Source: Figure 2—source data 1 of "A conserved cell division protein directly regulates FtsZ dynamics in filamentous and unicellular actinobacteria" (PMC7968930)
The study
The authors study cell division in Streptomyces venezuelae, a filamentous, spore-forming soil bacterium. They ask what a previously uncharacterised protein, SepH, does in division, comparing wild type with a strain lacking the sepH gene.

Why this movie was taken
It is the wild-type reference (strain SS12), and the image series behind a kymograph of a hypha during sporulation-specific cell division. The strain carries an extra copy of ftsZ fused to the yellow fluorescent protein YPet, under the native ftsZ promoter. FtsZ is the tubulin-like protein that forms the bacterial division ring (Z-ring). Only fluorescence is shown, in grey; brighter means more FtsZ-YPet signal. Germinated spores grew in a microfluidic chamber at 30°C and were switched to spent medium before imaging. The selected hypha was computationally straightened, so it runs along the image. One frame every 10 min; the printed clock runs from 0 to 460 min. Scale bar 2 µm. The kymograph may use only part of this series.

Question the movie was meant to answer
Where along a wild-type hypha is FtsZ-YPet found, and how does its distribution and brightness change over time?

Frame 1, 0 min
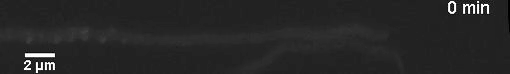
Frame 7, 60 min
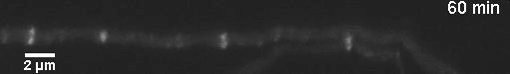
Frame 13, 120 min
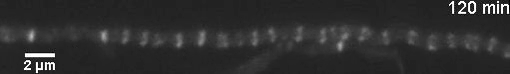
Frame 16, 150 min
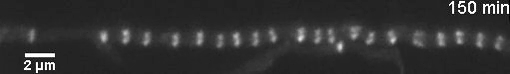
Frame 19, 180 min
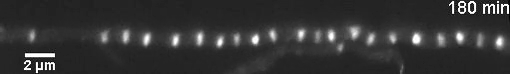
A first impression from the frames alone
Early rings look winner-takes-all, while later rings coexist at the same spacing. Seen: at 20 min two rings sit about 2 µm apart; by 30 min the tipward one is gone and the first is very bright. At 50 min several weak foci lie near the rear site, at 60 min one ring dominates, and at 70 min it is very bright. From 100 min rings 1-2 µm apart coexist, when total signal is higher. Inference: with scarce FtsZ, neighbouring assemblies compete for one pool and one survives; higher ftsZ expression or added positive regulators lift competition and permit a ladder. This could explain how one protein gives sparse cross-walls and then dense sporulation septa. Simple turnover without transfer is possible.

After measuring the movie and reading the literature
Early division rings: short-lived neighbours and brief flares
Before spore walls form, faint patches of the division protein FtsZ come and go while a few isolated rings persist, some after a brief flare (4 of 9 rings measured), but being near a bright ring did not consistently doom a faint patch.

A Streptomyces hypha makes a few cross-walls while growing and dozens of septa when it sporulates, using the same FtsZ. The first reader proposed that early rings compete for scarce FtsZ until one wins, and that more FtsZ later lets many coexist. The tests that would decide this, changing FtsZ levels, imaging each minute and comparing delta-sepH, could not be done with these movies.

The events are real. A second ring appears 2.2 µm from the first at 20 min and is gone at 30 min, when the first is nearly three times brighter. The rear site condenses from several foci to one ring that saturates at 70 min. Background is steady and total signal rises smoothly through the 30 min flare, so a focus jump is unlikely.

'Winner-takes-all' fits less well. The partner's loss is 34% of the ring's gain. Ten minutes later the ring gives back 9328 units while other foci gain 10725. The mid-hypha 'winner' soon has neighbours at 1.2 and 2.3 µm and fades or slides.

Is a faint focus likelier to vanish beside a brighter one? In this movie the trend is the reverse (8 of 15 survive near, 4 of 15 away, p=0.26; 4 of 4 versus 1 of 7 with one stricter cut-off, p=0.015). In wild-type Video 1 it favours competition (0 of 7 near, 26 of 62 away, p=0.04), as does a 5 µm radius (8 of 34 versus 18 of 35, p=0.025), but only two of seven cut-offs reach 0.05.

A flare at ring birth is not general: 2 of 2 rings here and 2 of 7 in Video 1, one of the four marginal. One Video 1 flare had no detected neighbour, and one partner vanished without feeding its neighbour.

Some measurements speak for a shared pool and against simple turnover. Ring 101 and the other foci change oppositely (r=-0.76, p about 0.004), the rear ring less so (-0.45, p=0.08). In Video 1, 6 of 7 rings have the same sign against other foci, none significantly; against diffuse signal 4 of 7 reach p<0.05, but baseline subtraction biases that test.

The best reading, at about 55%, is routine turnover of faint patches with a few becoming lasting rings, and pool sharing possible but unproven. What is seen is loss, flare and persistence; the cause is untested.

The source paper's figures do not describe these early events, and its kymograph very probably starts after them. FtsZ dose as a control of sporulation septation is published (PMC3781837).

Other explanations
1. Competition for a limited pool with one survivor, relieved by more FtsZ (the reader's claim), about 20%. FOR: the opposite changes above; in Video 1, 0 of 7 weak foci within 2.5 µm of a stronger one survived against 26 of 62 elsewhere (p=0.04). AGAINST: of seven cut-offs tried in Video 1 only two gave p<0.05, uncorrected, and comparing only dim foci removes the effect (p=0.57); in the main movie the trend is reversed (frames 1-5, <1600: 4/4 near versus 1/7 away, p=0.015; frames 1-8: 6/10 versus 1/9, p=0.057); ring 101 returns its gain.

2. Local coalescence of patches into one ring, about 15%. FOR: rear site frames 6-7, neighbours lose about 3900 and the ring gains 5313; mid site, three foci become one. AGAINST: merging is not seen at 10 min steps; at the mid site the loss (5123) exceeds the gain (2635).

3. Focus or lamp jump, below 5%. AGAINST: steady background, smooth total across the frame 4 flare. Clipping only underestimates the flare. The frame 9 drop is unexplained but falls after the events.

4. The ladder arises from a developmental programme, not relief of competition; compatible with all of the above. WhiA activates ftsZ, ftsW and ftsK together (PMC3781837), so total FtsZ cannot be separated from other regulators here.

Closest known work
Nearest: PMC3781837 (opened). ftsZ is upregulated for sporulation, repressed by BldD in vegetative growth and activated by WhiA; it cites that constitutive ftsZ overexpression restores sporulation septation to whi mutants in S. coelicolor. Same: FtsZ dose helps separate cross-walls from ladders. Left as new: only the fate of neighbouring early foci and the flare, in few events.

PMC8748795 (opened): wild-type sporulation rings brighten, mature and disassemble in about 2 h; SepX and DynB stabilise rings, and mutants have loose, dynamic FtsZ at normal levels. Differs: stability, not amount; ladder rings.

PMC2625393 (opened): dispersed FtsZ, then patches, foci and ladders. Differs: no paired-ring fate.

PMC9823044 (opened): phospho-variants may be 'competed out' by wild-type FtsZ. Differs: competition between variants, not sites.

PMC8079713 (not opened; abstract): treadmilling and ring condensation in B. subtilis.

Searches on limited FtsZ found no ring-competition paper in Streptomyces; only open-access titles and abstracts were covered.

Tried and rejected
Focus or lamp jump: unlikely. Complete partner-to-ring transfer: rejected for ring 101 (3520 of 10222). Rival-dependent loss of weak foci: not settled, opposite trends in the two wild-type movies and cut-off dependent. Flare as a general rule at ring birth: rejected (4 of 9), and my first visual count of 3 in Video 1 became 2 under a fixed 1.5 threshold. Pool coupling in Video 1: same sign in 6 of 7 rings but not significant against foci; the diffuse test is biased by baseline subtraction. Delta-sepH traces: unusable.

